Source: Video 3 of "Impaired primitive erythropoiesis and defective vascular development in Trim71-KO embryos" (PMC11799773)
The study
The authors compare mouse embryos lacking Trim71 in all cells (Trim71-KO) with wild-type littermates between E7.5 and E10.5, and ask what Trim71 does in the development of blood cells, blood vessels and the heart.

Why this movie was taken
It is part of the examination of heart function. It shows one whole Trim71-KO embryo at E10.5, filmed during dissection in PBS under an Olympus SZX10 stereomicroscope. Single view, ordinary light, no fluorescent marker or stain; colours are natural, and any red comes from red blood cells. Nothing in the frame is labelled. In the study, an embryo with no heart contraction for more than 60 s was scored as having no heartbeat; otherwise the rate was calculated from the time between contractions. The scale bar reads 200 pixel, with no length in µm. There is no clock, the frame interval is not given, and some frames of the file are repeats.

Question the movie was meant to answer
Does the heart of this embryo contract during the recording, and if so, how often?

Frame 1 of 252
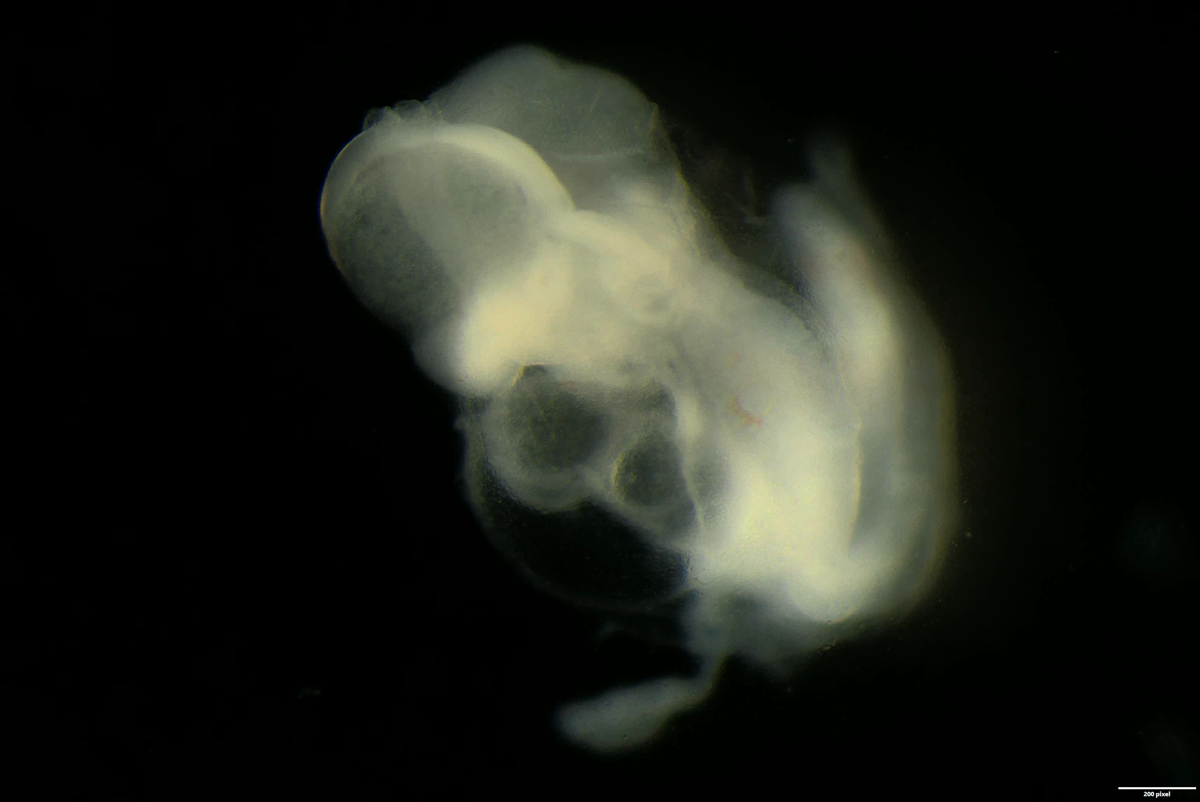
The system is the embryonic heart and circulation of a Trim71-KO mouse at E10.5. In normal embryos, pacemaker cells at the inflow end start each beat. Calcium-triggered contraction then sweeps from the atrium through the ventricle to the outflow tract, driving primitive red cells from the yolk sac through the vessels. The first contractions normally begin around E8.0 (PMC5059139), and by E10.5 the embryo depends on flow for oxygen and for vessel remodelling. The movie tests whether this heart muscle still contracts, and at what rate.

The heart has formed and apparently looped: thin, translucent walls enclose at least two rounded chambers below the head, probably ventricle or outflow and atrium, though their identity is uncertain from this view. The pericardial sac balloons well beyond the heart, suggesting fluid build-up, which often accompanies failing circulation. The chambers show no red blood, and the embryo is pale except for one short reddish streak in the trunk, probably a few red cells held in a vessel. Too few red cells, blood loss during dissection or poor flow could each explain this pallor. One frame cannot show beating, so the test is whether the chamber walls move inward and relax independently of the body. Cooling in PBS could also slow or stop a living heart.

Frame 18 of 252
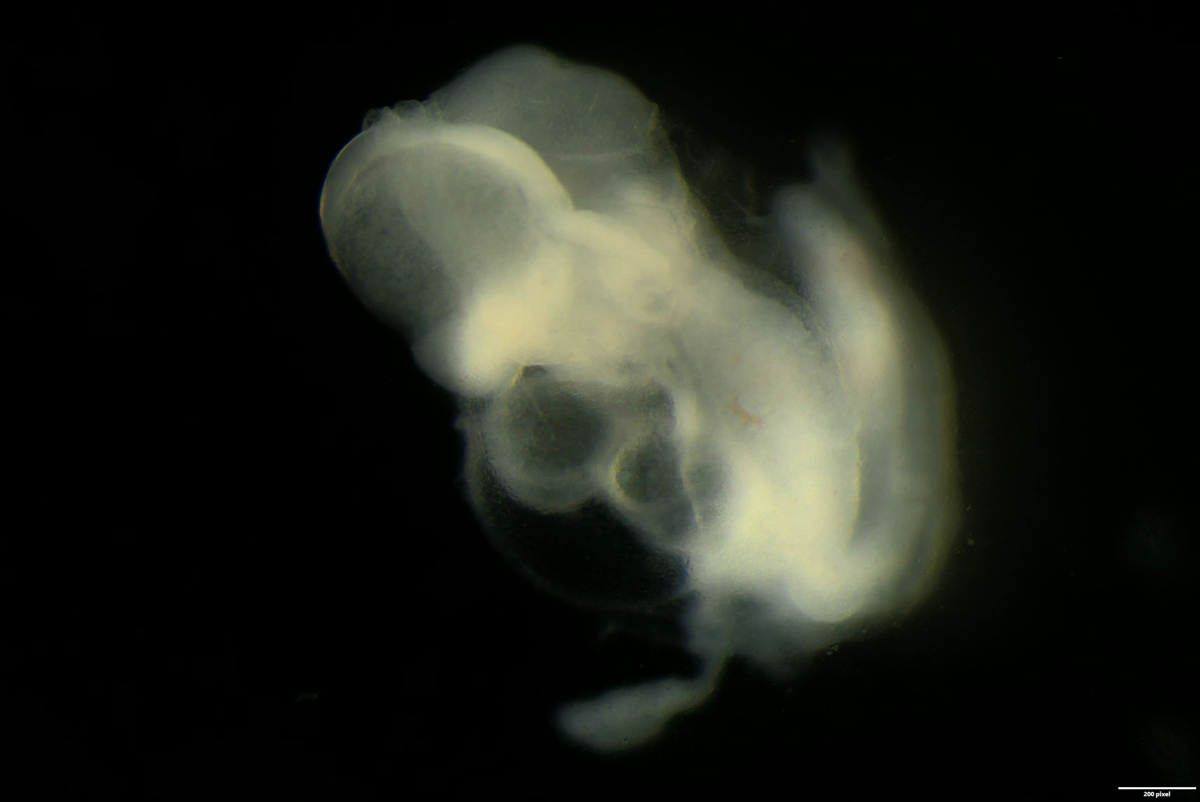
The heart rests until about frame 14, and then the chamber nearer the trunk starts a small contraction. From frame 15 its facing edge twitches toward the other chamber and returns, while its trunk-side wall draws inward, so by frame 18 its cavity is slightly narrower and paler. The farther chamber has not shortened. Instead its lower wall eases slightly outward, as it would if fluid were entering it, before the head or trunk has moved appreciably.

A pacemaker impulse has therefore probably reached the nearer chamber first, and calcium release is shortening its muscle. A first-contracting chamber that fills its neighbour would fit atrium feeding ventricle, but a single partial movement does not settle their identities. The preceding stillness was a rest, not arrest.

With no known frame interval, that rest cannot be set against the 60 s criterion. The swollen pericardial sac keeps its shape. The reddish streak stays in place, so these red cells are probably sitting in a vessel without detectable flow, although one short streak says little about the whole circulation.

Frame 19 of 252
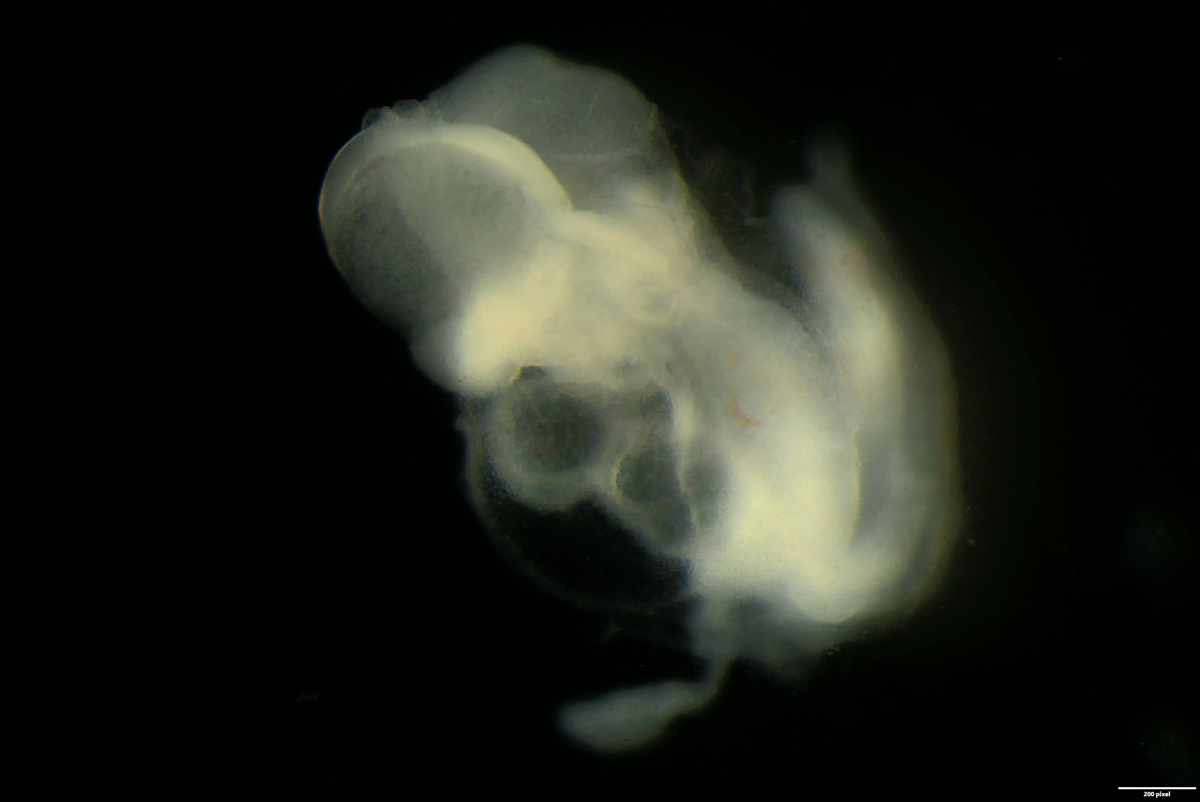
The contraction now reaches the farther chamber, about four frames after the nearer one began, so muscle in both chambers is still excitable and able to shorten. Within one frame, the farther chamber's lower wall starts to draw inward and its cavity pales. The nearer chamber is still narrowing: its trunk-side wall moves further in and its facing edge shifts a little toward the trunk, leaving a thicker-looking band of tissue between the two cavities.

The chamber edges move in different directions, which favours active shortening over drift of the whole embryo. The head and trunk also begin to shift, and they move apart rather than together, so the beat is probably tugging on the body around it.

This order, nearer then farther with a delay, is what excitation passing from atrium to ventricle would give, with calcium release in the cardiomyocytes driving each step. Fluid pushed between the chambers could add to the movement. The red streak shifts only with the trunk tissue around it, so no blood flow is evident. Relaxation and a second contraction are needed to confirm a beat and measure its rate.

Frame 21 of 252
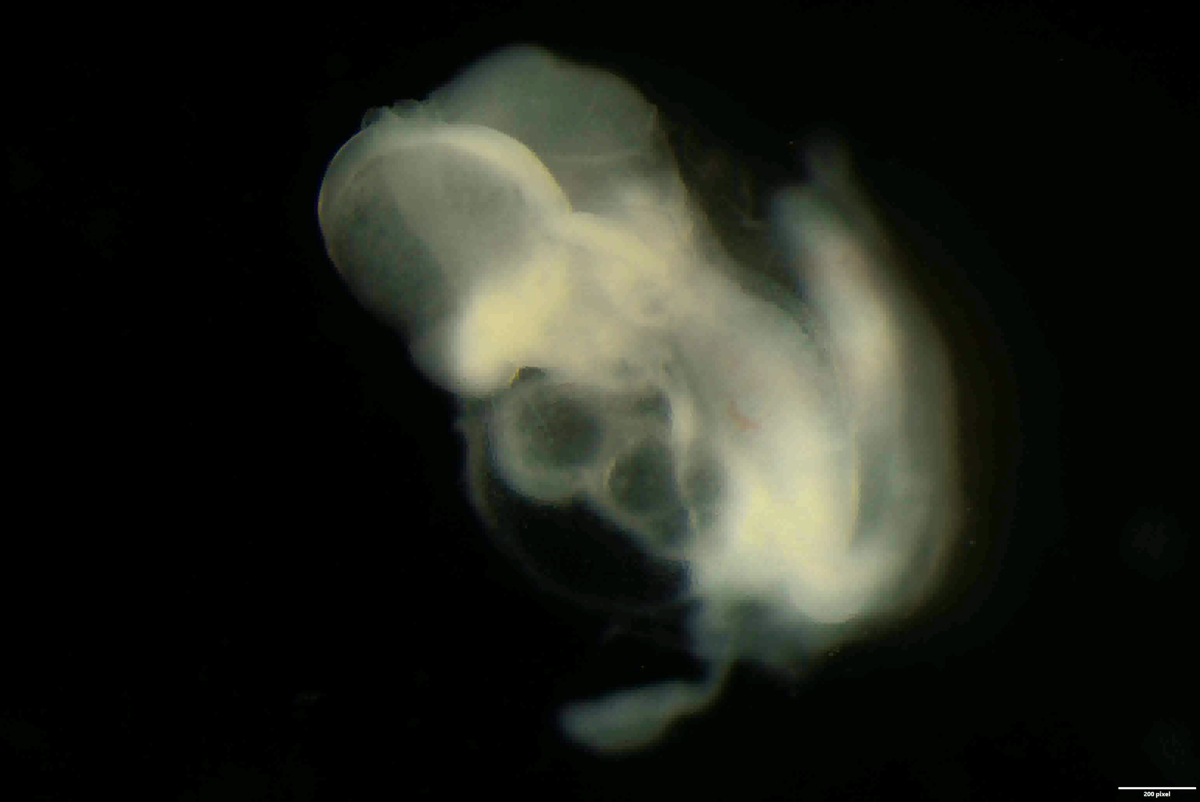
The heart is partway through a beat, with its two chambers now out of phase. The nearer chamber reaches its narrowest at frame 20, then starts to reopen by frame 21 as its facing edge sweeps back toward its neighbour. Over the same two frames the farther chamber shortens strongly: its lower wall pulls up toward the head and its cavity shrinks inside a thicker rim. The image softens at frame 21, but these wall shifts are too large to come from that alone.

The nearer chamber is probably relaxing and refilling while the farther one contracts. If these are atrium and ventricle, this order fits excitation spreading from one to the other with a delay. The farther chamber's pull, or fluid forced back from it, could also help to open the nearer one.

The head and trunk are pushed a little way apart as the farther chamber shortens, by roughly half as much as that chamber's wall moves, so the beat is strong enough to rock the body. The red streak travels with the trunk tissue, so there is still no sign of blood flow. The farther chamber has not yet relaxed, and one beat gives no rate.

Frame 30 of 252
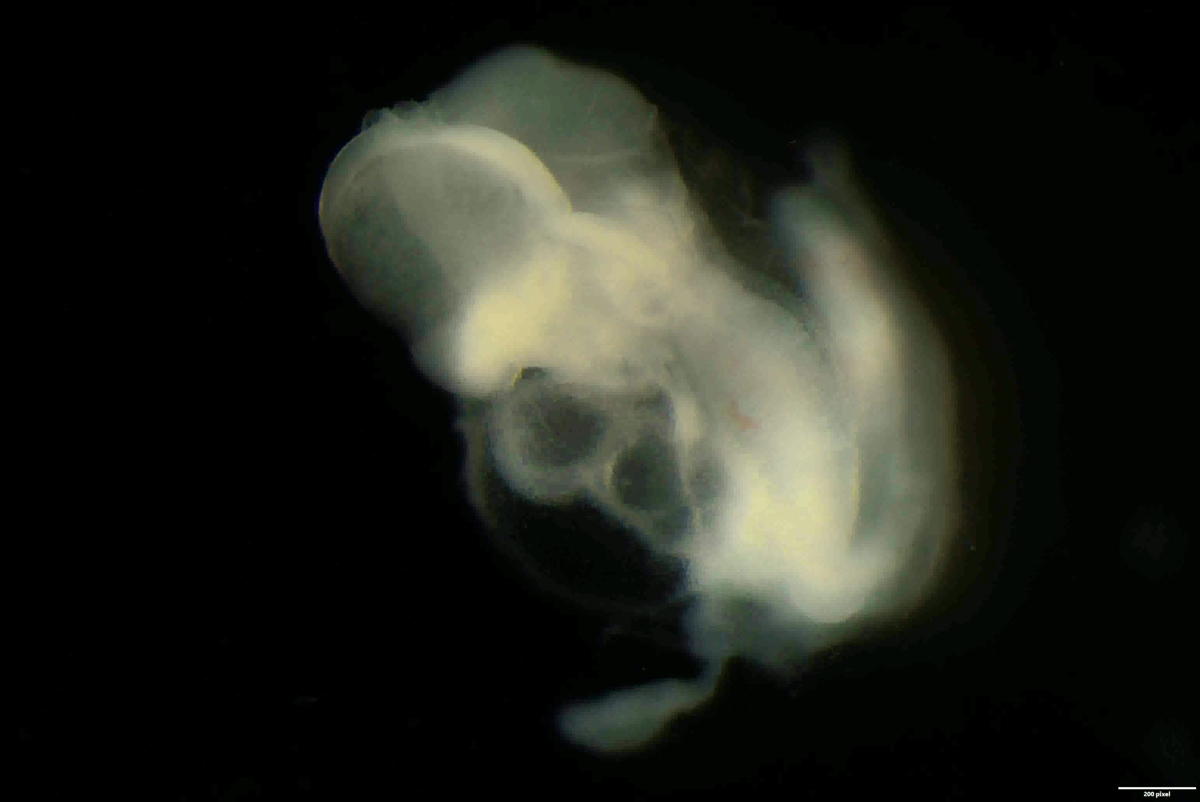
The farther chamber completes its contraction and begins to relax. From frame 21 to about frames 25 to 27 its lower wall climbs further toward the head, its cavity becomes smaller and its rim thicker. From frame 28 this reverses, and by frame 30 the wall has come about halfway back to its resting position. The nearer chamber does the opposite: its facing edge bulges toward its neighbour until about frame 25, then eases back toward the trunk.

The farther chamber therefore shortens for about nine frames before calcium falls enough for its cardiomyocytes to lengthen again, probably as calcium returns to the sarcoplasmic reticulum or leaves the cell. The nearer chamber opens slightly wider than at rest while its neighbour is contracted. It could be filling from the veins, stretched by the farther chamber's pull, or receiving fluid driven backwards, and with no red cells inside the direction cannot be seen.

Head and trunk swing part of the way back as the farther chamber relaxes, which ties their movement to the beat. No second contraction follows, so the rate is still unknown. The red streak moves only with its surrounding tissue, again without detectable flow.

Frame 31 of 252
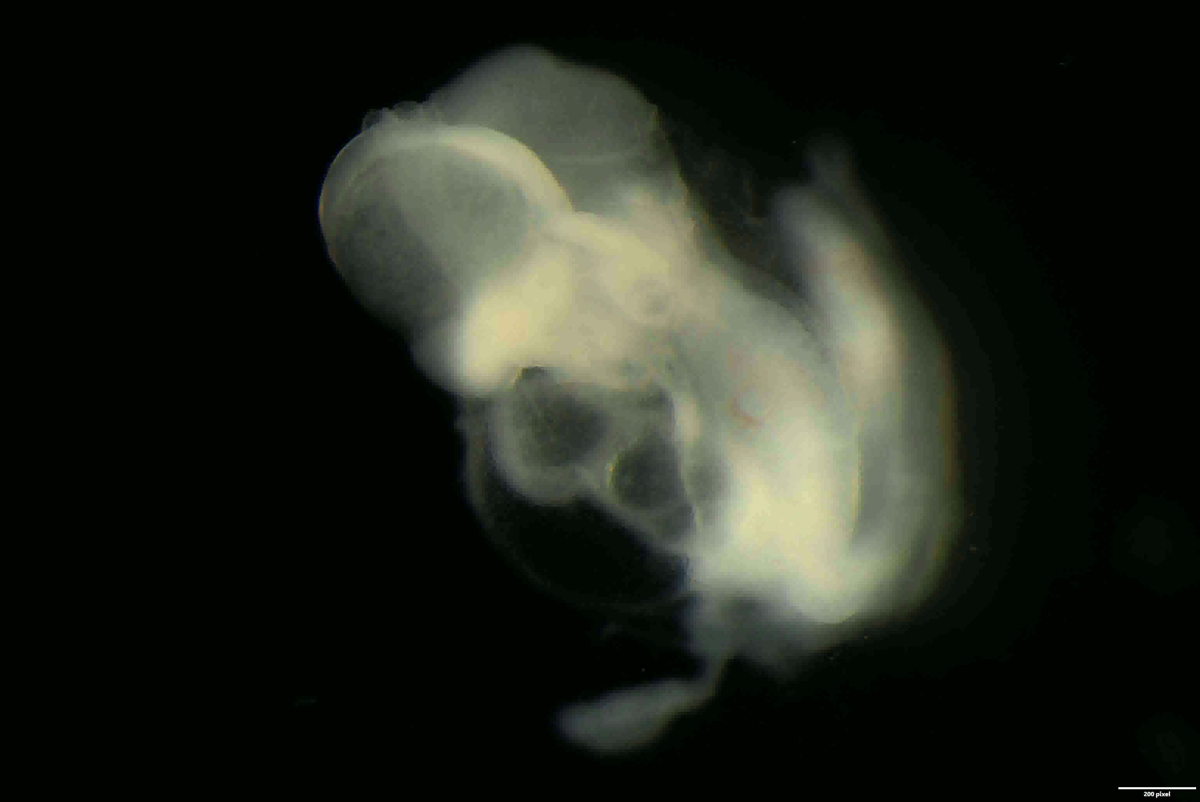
The farther chamber is still relaxing over this single frame and has not reached rest. Its lower wall settles a little further from the head but remains well short of its resting position, and its cavity is still smaller than before the beat. The nearer chamber and the band of tissue between the cavities change little. The tone also shifts across the head and trunk in the same frame, which reflects image compression, so the size of this one step is uncertain.

The muscle is therefore about midway through lengthening, consistent with calcium still being cleared from the cardiomyocytes of the farther chamber. No second contraction has begun, so the rate remains unknown. The red streak looks thinner and more sharply curved but keeps its position in the tissue. That sharper outline fits red cells held in a narrow vessel and is not evidence of flow.

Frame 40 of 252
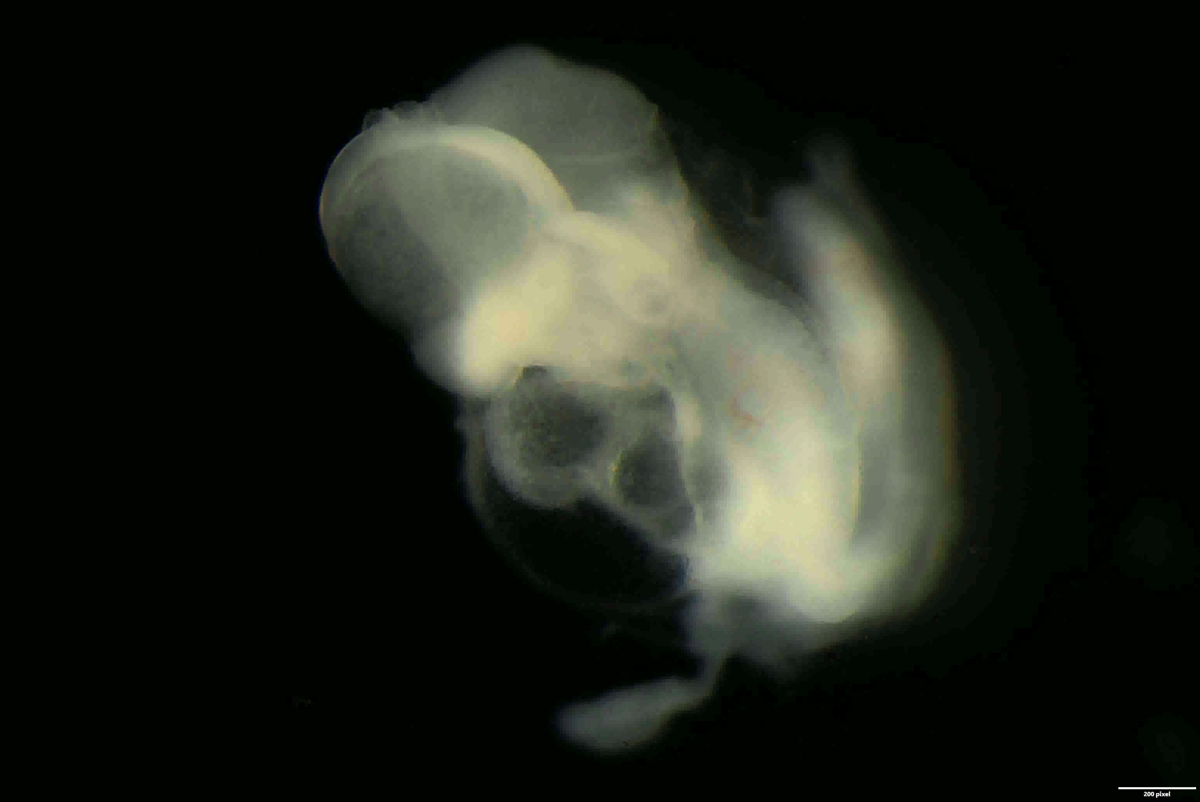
The heart is still relaxing slowly and does not start a second contraction. The farther chamber's lower wall settles further from the head and its outer wall eases outward, while the nearer chamber's facing edge creeps toward the trunk. The shifts are small but run steadily in one direction, and head and trunk drift back with them, so this is the tail of the beat.

The farther chamber's wall now looks mottled from about frame 35 onward. This could be the early muscle ridges (trabeculae) that line a ventricle at this stage, coming into view as the wall stretches, which would fit the farther chamber being ventricle. Compression could also add such texture, so its identity stays tentative.

Slow lengthening fits sluggish calcium removal or passive refilling, and cooling could contribute to either. The red streak stays in its tissue, with no detectable flow, and the rate is still unknown.

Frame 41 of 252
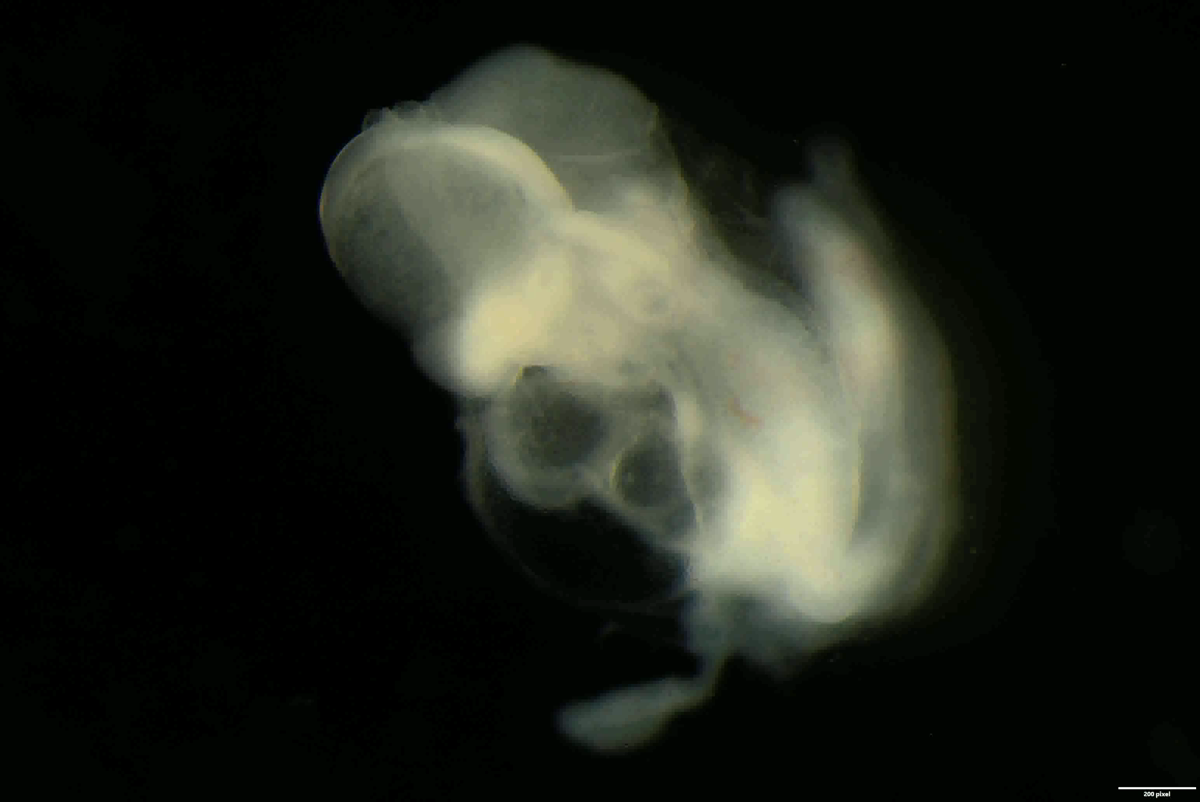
The heart shows no convincing movement over this single frame, so it is still in the late relaxation that follows its first beat. Both chambers keep their outlines, and the band of tissue between them and the farther chamber's lower wall stay close to where they were. The largest differences lie around the trunk, tail and surrounding fluid, where a compression refresh changes tone and texture without moving tissue.

The mottling of the farther chamber's wall largely smooths out in this same step, although the wall neither shortens nor stretches. It was therefore probably mostly compression texture, which weakens the frame 40 suggestion of trabeculae and leaves that chamber's identity as ventricle unsupported by wall texture. The chamber that contracts second is still the better candidate for ventricle.

The farther chamber's wall remains slightly short of its position before the beat, so slow lengthening is nearly but not quite finished. The red streak is clearer but fixed in place, consistent with red cells held in a vessel without detectable flow. No second contraction has started, so the rate remains unknown.

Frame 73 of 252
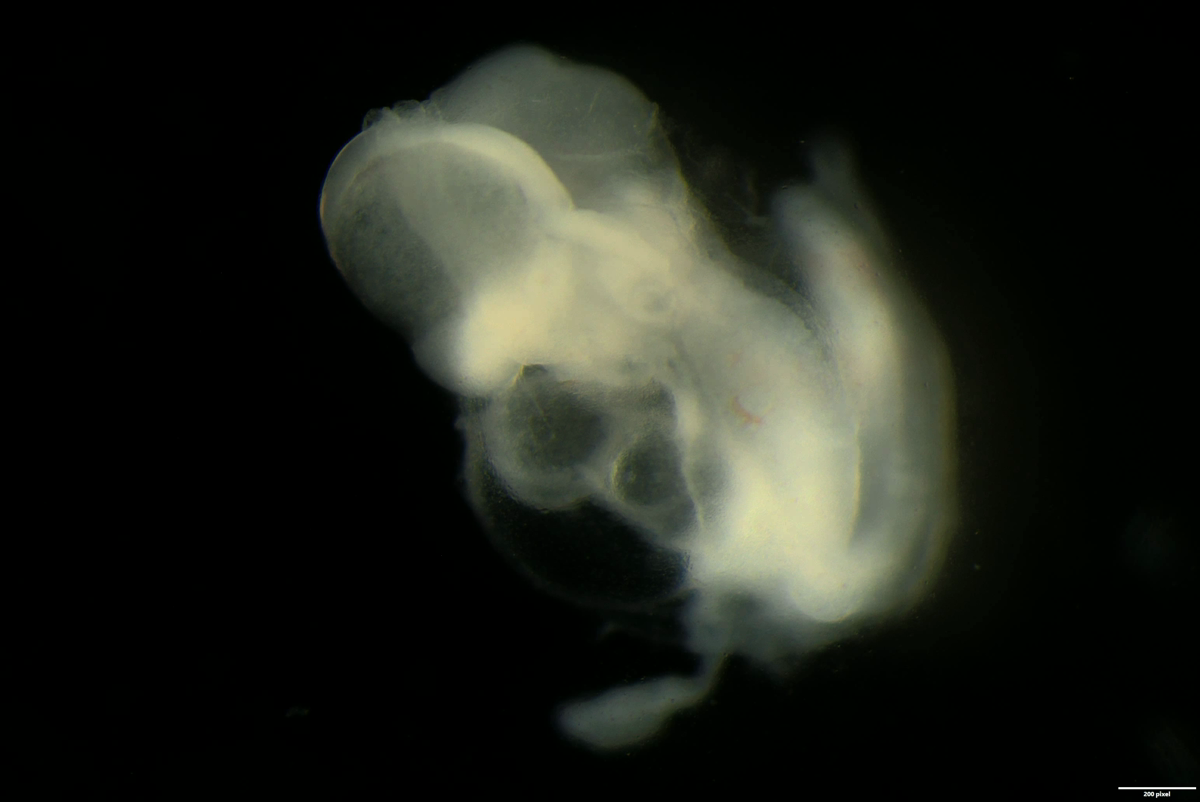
The heart finishes the slow tail of its relaxation by about frame 60 and then rests, with no second contraction since the beat that began near frame 15. The farther chamber's lower wall eases the last short distance to its resting position, and the nearer chamber's facing edge returns to where it was. After that both chambers and the tissue band between them hold still, and the pericardial sac stays distended.

Fifty-eight frames have passed since that beat began, against about 13 frames from the first narrowing of the nearer chamber to the start of relaxation in the farther one. So long a rest suggests infrequent pacemaker firing or impulses that fail to reach the muscle. Cooling in PBS could cause either, so the pause cannot be assigned to Trim71 loss alone. Without a frame interval, neither a rate nor the 60 s criterion can be applied.

Mottling in the farther chamber returns as image detail sharpens, so frame 41 may have dismissed it too firmly, but it still does not identify trabeculae. The red streak stays fixed, with no detectable flow.

